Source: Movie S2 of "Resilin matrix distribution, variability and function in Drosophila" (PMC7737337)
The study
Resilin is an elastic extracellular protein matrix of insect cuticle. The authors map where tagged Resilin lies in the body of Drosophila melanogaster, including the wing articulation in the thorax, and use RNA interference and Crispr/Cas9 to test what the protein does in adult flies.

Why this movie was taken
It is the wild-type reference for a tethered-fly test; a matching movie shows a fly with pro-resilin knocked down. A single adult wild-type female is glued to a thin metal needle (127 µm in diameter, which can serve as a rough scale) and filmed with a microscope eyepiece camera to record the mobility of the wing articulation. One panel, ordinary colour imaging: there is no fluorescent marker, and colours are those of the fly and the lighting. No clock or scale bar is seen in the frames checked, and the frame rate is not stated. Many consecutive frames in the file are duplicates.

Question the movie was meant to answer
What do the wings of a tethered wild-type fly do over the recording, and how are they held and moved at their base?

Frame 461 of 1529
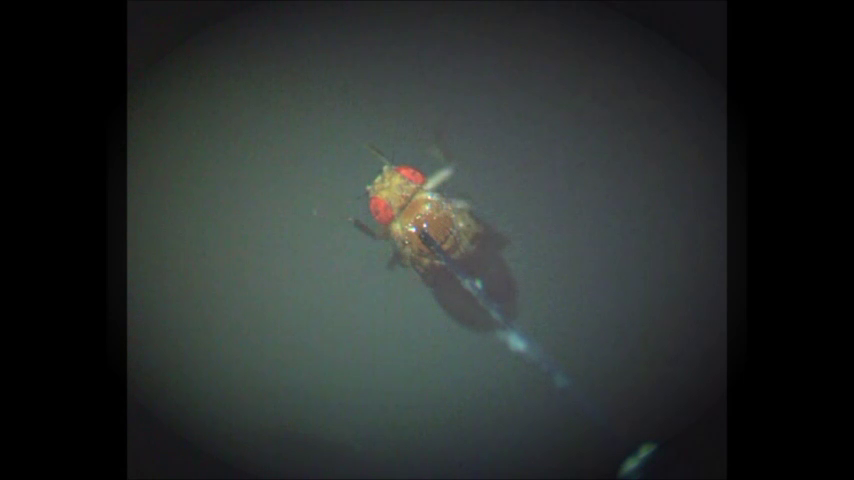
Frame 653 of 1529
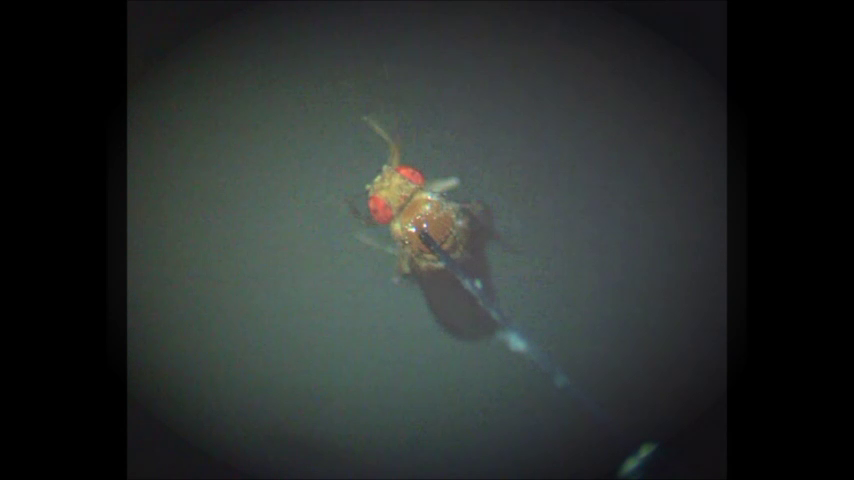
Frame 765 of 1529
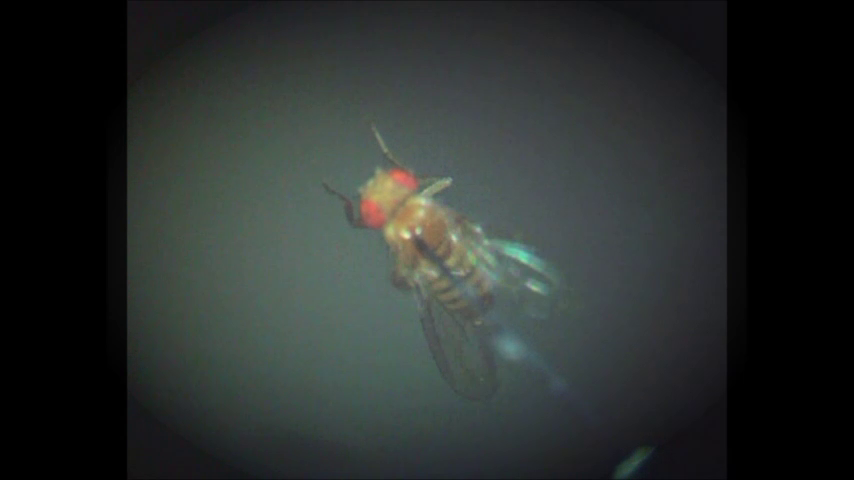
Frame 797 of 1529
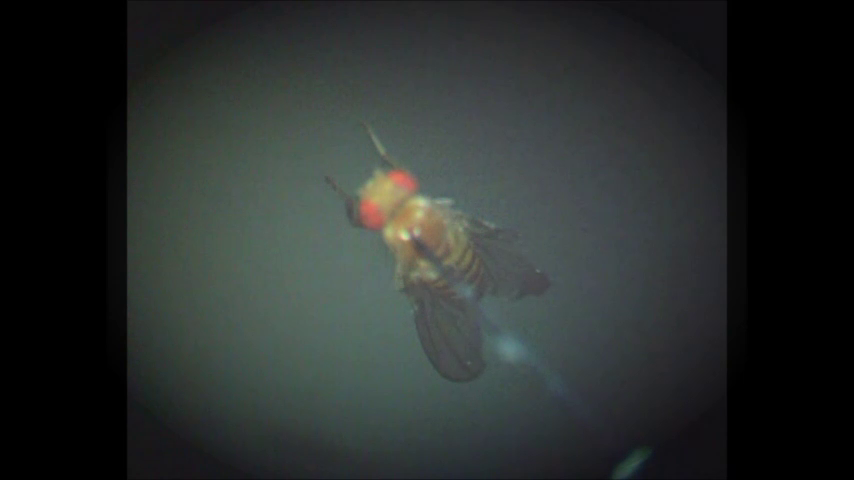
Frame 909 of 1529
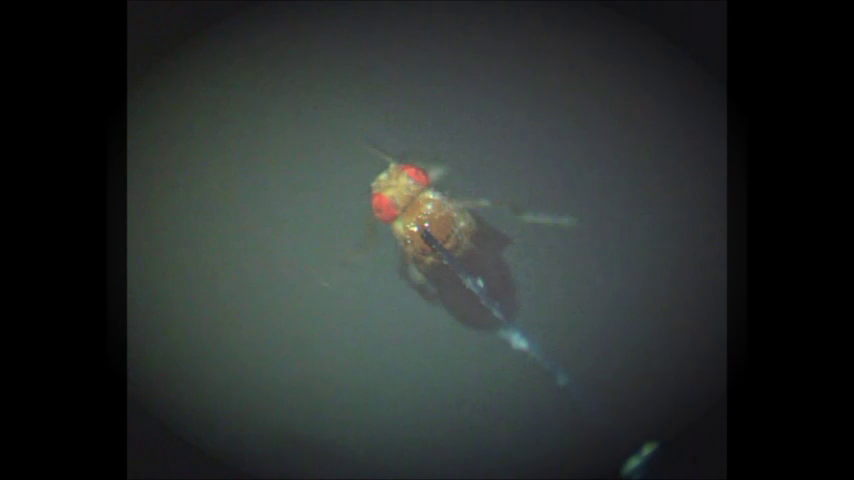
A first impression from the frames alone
The wild-type control itself seems to hold its wings tilted down, close to a droop-like posture. Seen: the parked wings form a short dark two-lobed shape, and the left lobe is especially foreshortened at 1310 and 1398 compared with the long veined blade at 786. Foreshortening is expected if blades tilt out of the image plane. Inference: a suspended wild-type fly without a foothold may lower its wings actively. If so, 'held-down' wings in a knockdown movie are diagnostic only if they are permanent or cannot be reversed; here the wings repeatedly leave the posture. This matters for scoring, although the tilt cannot be measured from above.

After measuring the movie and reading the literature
Tethered normal fly briefly lowers its wings
One glued-down normal fly mostly rested with its wings folded over a bent-down abdomen, but in three bouts its abdomen rose into view with the wings beside or below it, so a single overhead frame could pass for the resilin-deficient held-down posture.

The tests that would settle this cannot be run: there is one tethered wild-type fly, one camera, no side view and no foothold condition. Wing elevation and its cause are therefore untested.

The first reader noticed that this fly's parked wings look short and suggested that she holds them down. The shortening is real. After flight two dark lobes appear, each as its wing folds. In 3 of 3 long rests the left wing reaches about 103-107 px, against up to 184 px when held out. The thorax moves little, so the blades are seen obliquely. A downward slope is the likelier reading, because the needle stays in front of the wings, but body pitch may contribute.

These rests are not the held-down phenotype. The abdominal base, bright in flight, becomes dull on each side as that wing folds, while a scutum control is constant (R minus B 32 to 19, then 10-15). The wings lie over the abdomen, as in ordinary folding. In tethered knockdown Movie S3 tergites are visible between lateral wings in 17 of 17 frames viewed, and Fig. 7 shows the same contrast in untethered flies.

A held-down-like posture does appear in the control in three bouts (about 664-754, 1015-1114, 1315-1471), 28% of decoded frames after flight. The abdomen is in view with the wings beside or partly behind it. The base-colour test confirms uncovering in bout 3; bouts 1 and 2 are judged by eye. The frames 1310 and 1398 that the reader cited sit at the edge of and within bout 3. Hindlegs pass on the camera side of a lowered wing in 2 of 3 bouts, which suggests grooming; struggling or flight attempts remain possible. Medial parking is regained after 2 of 3 bouts; after the third the wing swings back behind the body.

One result goes against the reader's criterion: bout wings are not shorter in the median than resting wings (110 against 104 px), and by hand the knockdown wing looks longer relative to the head than the control's. Foreshortening is thus a poor droop score. Midline cover, persistence and side views would be better.

The paper defines the phenotype in untethered flies and uses the tethered movies for flight, so its conclusion is not undermined. It does not mention this posture. Fly grooming is well documented, though the passages read do not describe wing lowering; limited searches found nothing on resting wings without a foothold. What remains is a modest caution from one fly.

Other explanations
Shadow or body part: lobes appear with wing folding; under 3%.
Body pitch with ordinary level wings: 30% as main cause of rest shortening. For: the abdomen is foreshortened in flight frames, and my readings of thorax length (73-81 px) and head width (62-70 px) vary with the points chosen. Against: thorax/head 1.07-1.18 is not below about 1.0-1.09 in Fig. 7, a weak test on a dome. Pitch cannot explain the wing passing behind the abdomen with the thorax still.
Blade twist or focus loss: affects 694-797; 10% for the stable rests.
True held-down phenotype from fatigue or glue: 7%; medial park is regained after 2 of 3 bouts.
Active lowering because no foothold: about 10%; untested.
Struggling or flight attempts instead of grooming in bouts: 30%; left wing thrown out at 1057-1105 and 1408-1486.

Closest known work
Nearest opened: PMC7737337, the source. Same: wing posture as the resilin phenotype, bare tergites with lateral wings. Differs: states that immobile wild-type wings lie flat on the dorsum and does not report lowered wings in the tethered control. Left as new: only that one tethered control passes through a similar-looking posture.
PMC9539844 (opened, passages): same phenotype in D. suzukii, dorsal and lateral views in its figure on the phenotype (legend read, figure not viewed); no tethered control in the passages.
PMC5614557 (opened, passages): wing and abdomen grooming is ordinary behaviour; the passages do not describe wing depression.
PMC5860874, PMC10183093 (search openings only): time spent grooming; tilt mutant with wings held out. No paper found on resting wing elevation without a foothold; six searches on this, matching titles and abstracts only.

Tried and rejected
Rests as equivalent to held-down: rejected, since rests cover the abdominal base while S3 leaves tergites bare.
Foreshortening as a droop score: rejected twice. By hand the S3 knockdown wing spans about 2.3 head widths against about 1.5-1.7 in the parked control (views differ), and within the control bouts are not shorter in the median than rests (110 against 104 px).
S3 at gain 1.6 was saturated. S3 colour patches could not be calibrated, having no covered state. Pitch from thorax length was too imprecise. Tracker output in flight and at 760-790 is not used.

